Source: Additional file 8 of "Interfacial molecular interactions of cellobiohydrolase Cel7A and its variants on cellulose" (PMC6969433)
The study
The authors film single fluorescent molecules of the cellulose-degrading enzyme Cel7A from the fungus Trichoderma reesei on cellulose fibrils in vitro and measure how long each stays bound. They compare wild type with the catalytically deficient mutant E212Q, each either intact or cut down to its catalytic domain ("core", without linker and cellulose-binding module).

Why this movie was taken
It is one of two movies of the E212Q core. Fibrils of acid-treated algal cellulose (Cladophora aegagropila) lie on hydrophobic glass treated with BSA. The enzyme carries the dye Cy5; spots are labelled enzyme within about 100 nm of the glass, seen by total internal reflection fluorescence (TIRF) microscopy. An oxygen-scavenging buffer slows bleaching and blinking, but Cy5 still bleaches. Single greyscale panel, 66 × 66 µm; laser excitation covers an area about 50 µm across. Taken at 1 frame per second, 2500 frames (about 42 min), played at 20 frames per second; many frames in this file are repeats. No clock or scale bar.

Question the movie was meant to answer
Where does the mutant catalytic domain bind on this surface, and how long do individual molecules stay?

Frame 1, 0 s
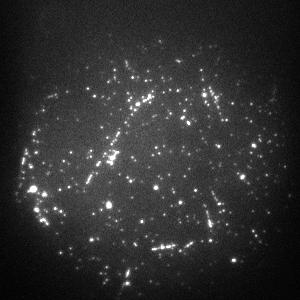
The enzyme on view is the catalytic domain of Cel7A, which normally threads the reducing end of a cellulose chain into a long tunnel, clips off cellobiose and slides forward processively. Glu212 is the catalytic nucleophile, so E212Q can still hold a chain but can barely cut it. Without hydrolysis to drive it forward, a threaded molecule should stay in place until it backs off the chain. Removing the linker and cellulose-binding module also takes away the usual anchor to crystalline faces, so binding rests on the catalytic domain alone. The experiment asks where that domain settles and for how long, with Cy5 bleaching able to mimic release.

Many molecules are already bound. They line up in beaded, gently curved rows, most clearly along one long track through the centre, which marks otherwise unlabelled cellulose fibrils. The uneven beads suggest that occupancy varies along a fibril. Many other molecules sit alone between the rows, probably stuck to imperfectly blocked glass or to short cellulose fragments. The largest, brightest spots are probably aggregates or several enzymes together, for instance where fibrils bundle. Sparser signal toward the margins partly reflects weaker laser excitation. One frame cannot separate lasting binding from brief visits.

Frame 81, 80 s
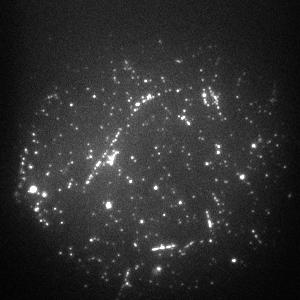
The cellulose-bound population is turning over while the fibrils stay put. Along the central fibril, some bound enzymes disappear and others arrive, so a gapped lower stretch becomes a nearly continuous row of beads, while the upper arc holds about as much enzyme as at the start. Bleaching cannot create new spots, so these gains mostly mean that enzyme from solution is still binding, though a blinking dye switching back on could mimic a few. Losses, such as the thinning beads along the lower-left fibril, could be either release or bleaching.

New molecules also settle between fibrils, and a large, hazy spot lands near the lower margin by about 67 s and remains, probably an aggregate. Many spots, including the brightest ones, hold their positions for the whole 80 s. No sliding along fibrils is visible, as expected for a domain that barely cuts, but this is a weak test: in other work even active Cel7A moved only about 39 nm in an average run (PMC8390518), far below the roughly 0.2 µm detail here. Repeated occupancy of the same rows suggests that the catalytic domain can find cellulose without its binding module.

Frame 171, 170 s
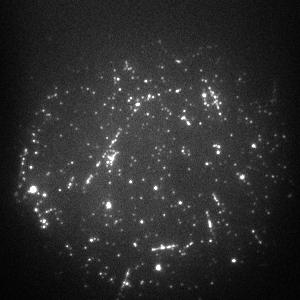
On the upper arc of the central fibril, losses now outpace arrivals. The arc's bound signal falls by about an eighth and its row opens into short runs, while the lower segment loses little overall: the beads that had just bridged its gaps go, but the stretch above the tangled patch holds or gains. Release and Cy5 bleaching would both look like this, so the thinning alone does not measure dissociation. The dense patch itself dims only slightly, so the several enzymes probably held on tangled cellulose there mostly remain.

Binding continues elsewhere. Near the lower-left edge a molecule lands by about 115 s between spots that were already there, completing a short row that is still present at 170 s, as expected if several enzymes share one otherwise dark fibril. The short fibril at lower right gains signal, nearly doubling between 80 and 170 s.

Surviving beads hold their places, which fits stalled catalytic domains, nonspecific sticking, or movement too short to resolve. The large spot near the lower margin sharpens and brightens by about 85 s, probably an aggregate settling closer to the glass.

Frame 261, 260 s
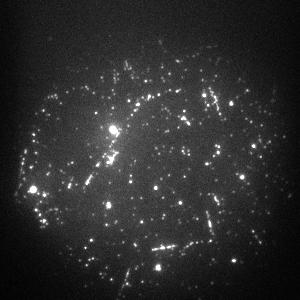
Two large particles, probably enzyme aggregates, reach the surface from solution. One first appears beside the central fibril at 215 s as a broad ring, the out-of-focus image of something above the glass, and within about 5–10 s it is a compact, very bright spot that stays. A second follows the same course near the upper-right fibrils, a faint haze at 230 s and a sharp spot by 235–240 s. Both hold many dyes, so neither reports single-molecule residence; whether the first grips cellulose or merely rests beside it is unclear.

Individual enzymes keep exchanging. The bead at the lower end of the central fibril's upper arc, dark from about 220 s, is back by 245 s, by rebinding at the same site or by a blinking dye; one bead in the gap below it stays lit throughout. Others extend the row beside the short lower fibril. The segment near the landing site loses beads, and several isolated molecules vanish, by release or bleaching. The brightest older spots and many fibril beads remain fixed. Continued occupancy of the same tracks strengthens the case that the catalytic domain finds cellulose alone.

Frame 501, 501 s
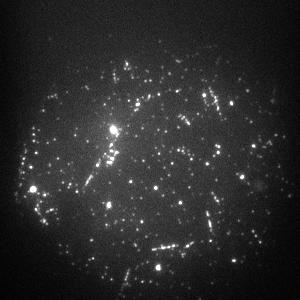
Bound catalytic domains are being lost from parts of the central fibril faster than they are replaced. The upper arc dims by about a seventh, and the bead that occupied the gap between it and the large aggregate disappears at about 315 s and is not replaced by 501 s. Just below the aggregate, the stretch falls to about half its signal by 420 s, then partly refills by 501 s. The lower straight segment stays occupied and only slightly dimmer, and the tangled patch beside it holds nearly all its enzyme. This patchiness could mean that some stretches offer more accessible chains or hold the enzyme longer, although random release and Cy5 bleaching could also produce it.

Binding has not stopped: a short row of molecules extends right of centre by 461 s, and beads brighten on the lower-left fibrils. The horizontal fibril near the bottom keeps its pattern and brightness throughout, consistent with long-held enzymes, though rebinding at the same sites could look similar. Both landed aggregates stay put, and a faint haze at right by 501 s is probably another particle still above the glass.

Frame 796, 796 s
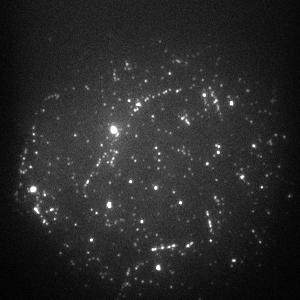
The lower half of the central fibril is now losing visible enzyme. From 501 to 796 s its straight segment loses about a quarter of its signal, and the neighbouring tangled patch loses about half, with abrupt losses around 620–700 s that leave a few separate beads. Sudden loss fits single molecules leaving or dyes bleaching, and the movie cannot tell which. The upper arc behaves differently: it dips near 700 s, gains a molecule at about 720 s, and stands at 796 s as a nearly continuous row about as bright as at 501 s. Cellulose there still accepts enzyme, as expected when the substrate is barely cut. The stretch between the aggregate and the arc stays largely empty.

Right of the aggregate, a column of about four molecules is clear by 747 s. Two of its sites were already lit and flickering at the start; further molecules join at about 500 and 590–630 s, so enzyme is probably accumulating on dark cellulose or on one sticky patch of glass. The horizontal fibril keeps its beads, though continual replacement remains possible. The haze at right gives way to a compact spot by 520 s, probably a small aggregate that landed and stays.

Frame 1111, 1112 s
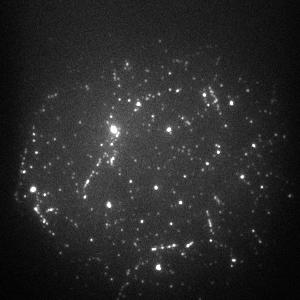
The clearest gains are now beside the large aggregate and at the central fibril's lower tip. A molecule lands just above the aggregate at about 840 s and stays, the stretch just below it gains roughly half again in signal by 1007 s, and most of that remains at 1112 s. The tip, first lit at about 790 s, brightens by 954 s, almost goes dark near 985 s, then returns about twice as bright from 1000 s and holds steady. That break means the earlier and later beads need not be the same enzyme. Elsewhere the fibril changes little: the lower segment and tangled patch gain only slightly, while the upper arc loses about a fifth of its signal, including the bead gained at 720 s, but keeps most of its bead positions. Chance arrival, release and bleaching are enough to explain this.

The column right of the aggregate loses one member at about 860 s but the other three persist, flickering, so it is not a brief cluster. A bright spot, probably a small aggregate, appears farther right at 881 s and stays. The horizontal fibril still holds its main beads, consistent with long-held enzyme, though unseen replacement remains possible.

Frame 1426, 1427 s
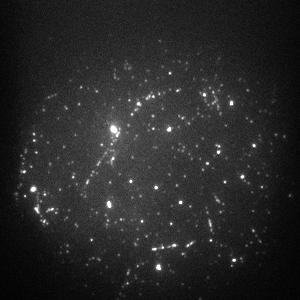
Individual catalytic domains keep binding cellulose that still accepts them, against a slow overall loss. A molecule appears on the central fibril's upper arc at about 1310 s and another of its positions brightens near 1410 s, so the arc ends slightly fuller than at 1112 s. At about 1310 s molecules also join the lower segment to the stretch below the aggregate, making a thin continuous line by 1374 s, yet both those stretches are dimmer overall at 1427 s. The gap between aggregate and arc remains mostly empty.

The bright bead at the fibril's lower tip, steady since about 1000 s, drops abruptly to a faint remnant at about 1285 s. If it was one enzyme, it stayed nearly five minutes, as a threaded, stalled mutant might; an equally sharp end could come from release or bleaching. The column right of the aggregate empties too, its last three molecules going dark at about 1120, 1360 and 1400 s. Two of those sites had been lit, with flickering, since the start, so they were either held for over 20 minutes or repeatedly reoccupied.

The lower-left fibril loses its most distal bead, whereas the horizontal fibril keeps its pattern.

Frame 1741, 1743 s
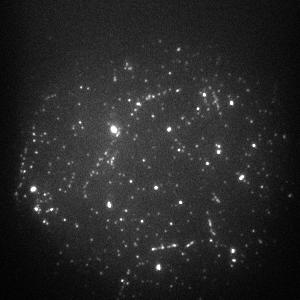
The two halves of the central fibril diverge. The lower segment stays a thin, nearly continuous row until about 1690 s, then loses roughly a quarter of its remaining signal, including a bead that goes dark abruptly at about 1710 s; the stretch just below the aggregate fades more gradually by over a third. The upper arc keeps nearly all its beads. With Cy5 bleaching mixed in, the loss cannot be read as a dissociation rate, and one bead contributes much of the sharp step.

A line of molecules lies above and to the left of the horizontal fibril throughout, probably on a dim fibril. One of its beads brightens at about 1515 s and fades by 1665 s, an apparent stay of two to three minutes, while the others remain, so the line is joined briefly rather than formed and lost. The horizontal fibril keeps its main beads, and the short lower-right fibril gains a molecule at its lower end at about 1590 s that it still holds at 1743 s.

Bright spots arrive at lower right at about 1460 s and near the top, in steps, at 1545–1570 s, and an existing right-hand spot brightens in one step at about 1605 s; these are probably small aggregates or multiply labelled clusters.

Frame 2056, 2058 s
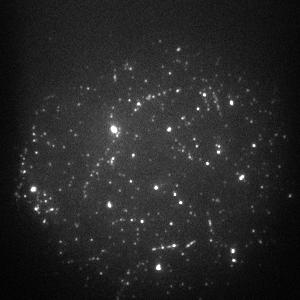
Enzyme keeps exchanging on and between the fibrils, while the central fibril slowly thins. Its upper arc keeps nearly all its signal. The lower segment, sparse at 1743 s, declines by about a further fifth, and a bead just below the aggregate that had been lit since the start goes dark at about 1840 s. Both halves still carry enzyme. Right of centre, a slanting row of molecules ending at a bright, long-standing spot persists throughout; its sites were already lit at 1743 s, and only a brief brightening near 2058 s is new. It is probably another fibril holding a stable set of enzymes.

Apparent stays differ widely. Between the fibrils, one molecule appears at about 1770 s and is gone 35 s later, while another arrives near the slanting row at about 1847 s and is still there at 2058 s. Brief visits could be weak, unthreaded contact or early bleaching; long ones could be a stalled, threaded enzyme, sticking to the glass or repeated rebinding.

The molecule gained at the lower end of the short lower-right fibril is lost at about 1945 s, some six minutes after it arrived. The horizontal fibril keeps its main beads, though its left end dims at about 1870 and 1925 s.

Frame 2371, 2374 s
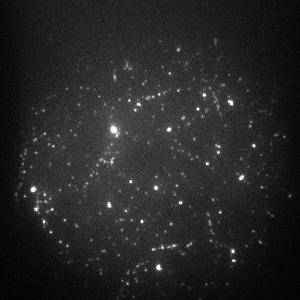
The catalytic domains keep exchanging, with the clearest gain where the tangled patch meets the central fibril. A molecule binds there abruptly at about 2163 s and stays, joining beads that were already lit into a bridge between the two, and more settle just above it from about 2300 s. Crossing or frayed cellulose there may offer extra accessible chains, but only the sustained occupancy is visible. The lower tip flickers and dims after 2322 s, while the upper arc keeps most of its row but loses signal at its far end at about 2225 s.

The lower-left fibril regains a bead at its distal end at about 2200 s and holds it, close to where one was seen and lost earlier, so that cellulose had not become unable to bind. The slanting row right of centre loses one long-lit bead at about 2360 s but keeps the others.

One isolated spot near the arc's left end appears at about 2090 s, then drops to about half its brightness in a step near 2360 s and remains. It probably carried two or more dyes and lost part of them, so it was not a single molecule leaving. The horizontal fibril still holds its main beads. A defocused particle near the top at 2269 s probably landed as the faint spot seen there afterwards.

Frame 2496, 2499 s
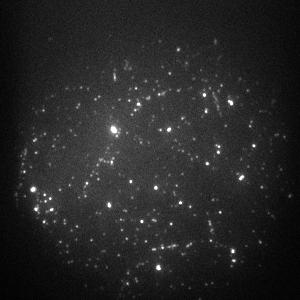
At the end of the recording, catalytic domains are still binding and leaving the same cellulose. The central fibril's lower tip flickers without a lasting gain. The upper arc loses one bead at about 2385 s and opens into shorter runs, but the site at its lower end, faint since then, lights up again by 2478 s. In the usually empty gap toward the large aggregate, a single molecule shows at about 2383–2388 s and is gone by 2393 s, so that stretch can be visited, though briefly; a bead that flashes directly above the aggregate at 2393 s lies off the fibril's line. The junction with the tangled patch stays occupied.

The lower-left fibril's distal bead dims by more than half but is still visible, by partial bleaching or replacement. The horizontal fibril keeps its main beads, consistent with long-held enzyme, though replacement could look the same. After about 42 min, binding on persistent tracks fits cellulose that this mutant has barely consumed and a domain that finds it without its binding module.

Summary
Intact Cel7A threads a cellulose chain into its tunnel and slides forward as it cuts. This E212Q catalytic domain barely cuts and has no binding module, so known chemistry predicts that a threaded molecule stalls until it backs off. Enzyme already decorates unlabelled fibrils at 0 s, and the same tracks stay decorated for 42 min. Arrivals and disappearances nearly balance throughout, at roughly 600 of each per 500 s including dye blinking, most of them between the clearest fibrils. On those fibrils the beads mostly stay in place and dim: the signal falls by about 40% although nearly all bead positions remain lit. The central fibril shows this as a slow decline, with its lower segment halving and its upper arc losing about a third, interrupted by single molecules arriving. Release, Cy5 bleaching or fewer labelled arrivals could each contribute. Large particles, probably aggregates, land at about 60, 215 and 230 s and remain. No sliding is visible, but average runs of even active Cel7A, about 39 nm in other work (PMC8390518), would be unresolved here.

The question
The movie answers this partly. On location, rows recur on the same fibrils from 0 to 2499 s, so the domain binds cellulose without its binding module, in line with other work in which Cel7A with and without it reached similar densities on bacterial cellulose (PMC13315674). Yet about three-quarters of the occupied spots lie away from the clearest fibrils, on glass or unseen cellulose. Duration is only bracketed. Among about 100 visits that began and ended in a clear dark background, the median apparent stay is about 25 s and most last under a minute; a few exceed five minutes. In contrast, about a third of the spots present at the start stay lit to the end. Bleaching and blinking shorten apparent stays, and unseen replacement lengthens them. A companion film of the wild-type core shows a similar spread of short stays, so these numbers do not isolate the effect of the mutation.

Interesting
1. About 45 of 55 fibril positions examined stay lit for nearly the whole movie, and many dim over time. They could be clusters losing dyes one by one, or chain ends and defects that recapture enzyme. Persistence is sure, cause unsure. Counting bleaching steps with super-resolved localisation would separate the two.

2. Bound signal falls by about 40% in both mutant-core films, but in a wild-type-core film it levels off after the first few minutes. Stalled enzymes that bleach and stay could invisibly block sites, whereas an active enzyme moves on and is replaced. This is speculative: laser dose, enzyme concentration and cellulose may differ between films. Vary laser exposure, then add enzyme with a second dye: blocked sites should take up less.

3. The gap between the central aggregate and the arc loses its last steady bead at about 315 s, 100 s after the aggregate lands, and is afterwards visited only briefly, as at about 2385 s. The aggregate could have lifted or covered cellulose, but one lost bead is weak evidence. TIRF plus atomic force microscopy of labelled cellulose, over many landings, would test this.

